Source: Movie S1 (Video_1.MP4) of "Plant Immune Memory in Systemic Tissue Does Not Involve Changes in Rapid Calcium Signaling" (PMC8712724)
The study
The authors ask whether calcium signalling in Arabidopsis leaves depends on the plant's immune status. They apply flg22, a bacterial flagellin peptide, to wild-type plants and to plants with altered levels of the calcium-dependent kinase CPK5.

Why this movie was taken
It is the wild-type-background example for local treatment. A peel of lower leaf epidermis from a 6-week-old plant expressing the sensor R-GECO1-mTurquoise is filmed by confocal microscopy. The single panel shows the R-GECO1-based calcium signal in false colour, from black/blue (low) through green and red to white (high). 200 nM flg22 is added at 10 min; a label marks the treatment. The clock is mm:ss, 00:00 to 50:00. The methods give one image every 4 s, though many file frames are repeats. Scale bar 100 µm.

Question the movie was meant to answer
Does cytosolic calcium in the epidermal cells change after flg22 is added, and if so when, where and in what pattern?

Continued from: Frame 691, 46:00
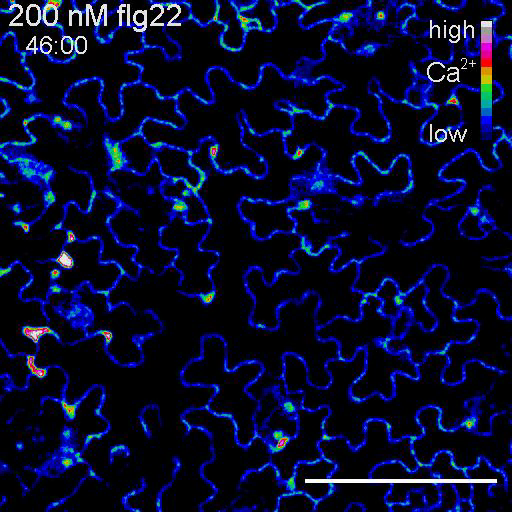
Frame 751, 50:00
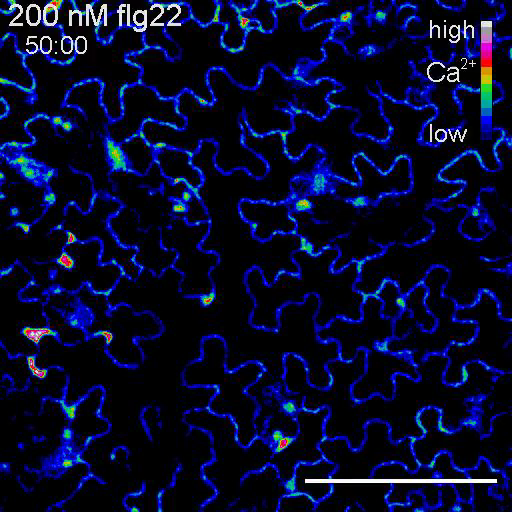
The epidermis reaches a low, steady level from about 47:00 and ends 40 minutes after flg22 with calcium entry and removal apparently near balance, only slightly above the level just before treatment. Remaining activity is local and now rarer than before flg22: spots in two upper lobes are gone by 46:40, points below the central stomatal area rise around 47:20, and one lobe end left of that area is high around 48:40. None recruits a neighbour, so these could be spontaneous firing or weak residual FLS2 signalling.

At the lobe right of the upper-left stomatal cells, the compact spot peaks at 46:16, gives way by 46:40 to a weaker stretch along the same border, and is high again at 46:56 before clearing. Repeats in place favour local calcium rises over streaming cytoplasm. The left-hand body dips, saturates at 48:00 and dips again, still unresolved.

Overall, the peel responded 4 to 7 minutes after addition with scattered, mostly stomatal starts, then apparent local relay, a partly shared second round, and slow recovery with unsynchronised repeats. Without a mock-treated peel, flg22 remains the likely rather than proven cause, and this movie alone cannot test CPK5's role.

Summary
Arabidopsis pavement cells hold cytosolic calcium low by pumping it into wall and vacuole. From other work, flg22 bound by FLS2 and BAK1 opens calcium channels. The sheet first settled, its margins falling by about a third in two minutes, while single cells fired local transients lasting about 16 to 40 s. After flg22 at 10:00 nothing shared appeared until small cells at the upper-left stomatal area rose at 14:24 and stayed high. From 15:52 to 16:32 four more stomatal sites rose, and pavement cells followed from about 16:40. Between 17:04 and 18:48 calcium filled cell outlines, appeared to pass to neighbours and reached most of the sheet, peaking at 18:24. A smaller, partly shared second maximum came at about 20:20, then a slow decline with local repeats. Less than half of the rise was left on the displayed scale by 27:36 and about an eighth by 41:36; a steady level near the pre-flg22 one began only at about 47:00. Pumping probably overtook waning influx, with bleaching a possible contributor if the display is not ratio-corrected.

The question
Yes: epidermal calcium changes after flg22. The first sustained rise comes at 14:24, about 4 minutes after addition, with broad recruitment 6 to 9 minutes after addition. It starts at several separate stomatal sites, with some pavement starts, spreads locally from cell to cell, repeats once in a loosely shared way, then declines out of step. The frames at 09:12 (low), 17:04 (patchy) and 18:48 (nearly sheet-wide) show the rise; 31:04 and 50:00 show recovery. The movie answers timing and pattern clearly for this peel. It answers causation only partly: background firing precedes treatment, and without a mock-treated peel a handling effect remains possible. It cannot test CPK5. The companion CPK5-line peel also starts at stomata, but from about 12:08; one peel of each cannot assign that difference to CPK5.

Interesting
First, the response combines many starts with local spread at two paces. Along one pavement margin the rise runs at about 2 to 3 µm/s, whereas handover from stomatal cells to their neighbours takes about 35 to 70 s. Neighbours may trigger one another through plasmodesmata or RBOHD-derived ROS; CPK5 phosphorylates RBOHD (PMC11759040), yet in flg22-treated leaves scavenging ROS weakened but did not abolish the calcium rise (PMC8747291). I am moderately sure of local spread and unsure of its route; staggered FLS2 activation could mimic it. Test with 4 s kymographs, spot application of flg22, and rbohD or plasmodesmal mutants.

Second, stomatal cells mostly lead: five complexes rose before the pavement around them, some one cell at a time, though other complexes lagged. Guard cells are a known site of FLS2 promoter activity (PMC4246182), but easier peptide access could give the same order. Test with FLS2 expressed only in guard cells or only in pavement cells.

Third, firing is loosely aligned around 20:20 and then loses alignment. Repeats come at varied intervals, often one and a half to five minutes, with no fixed period, and local firing is back to its pre-flg22 rate after about 40:00. This suggests separate channel and pump cycles in each cell rather than a tissue clock. Test by full-rate traces from many cells, with mock and fls2 controls.

A few left-hand corners enlarged and stayed at or near saturation at 50:00 beside low margins; pooling, a nucleus, damage or confined calcium cannot be separated without the mTurquoise channel, z-stacks and viability stains.

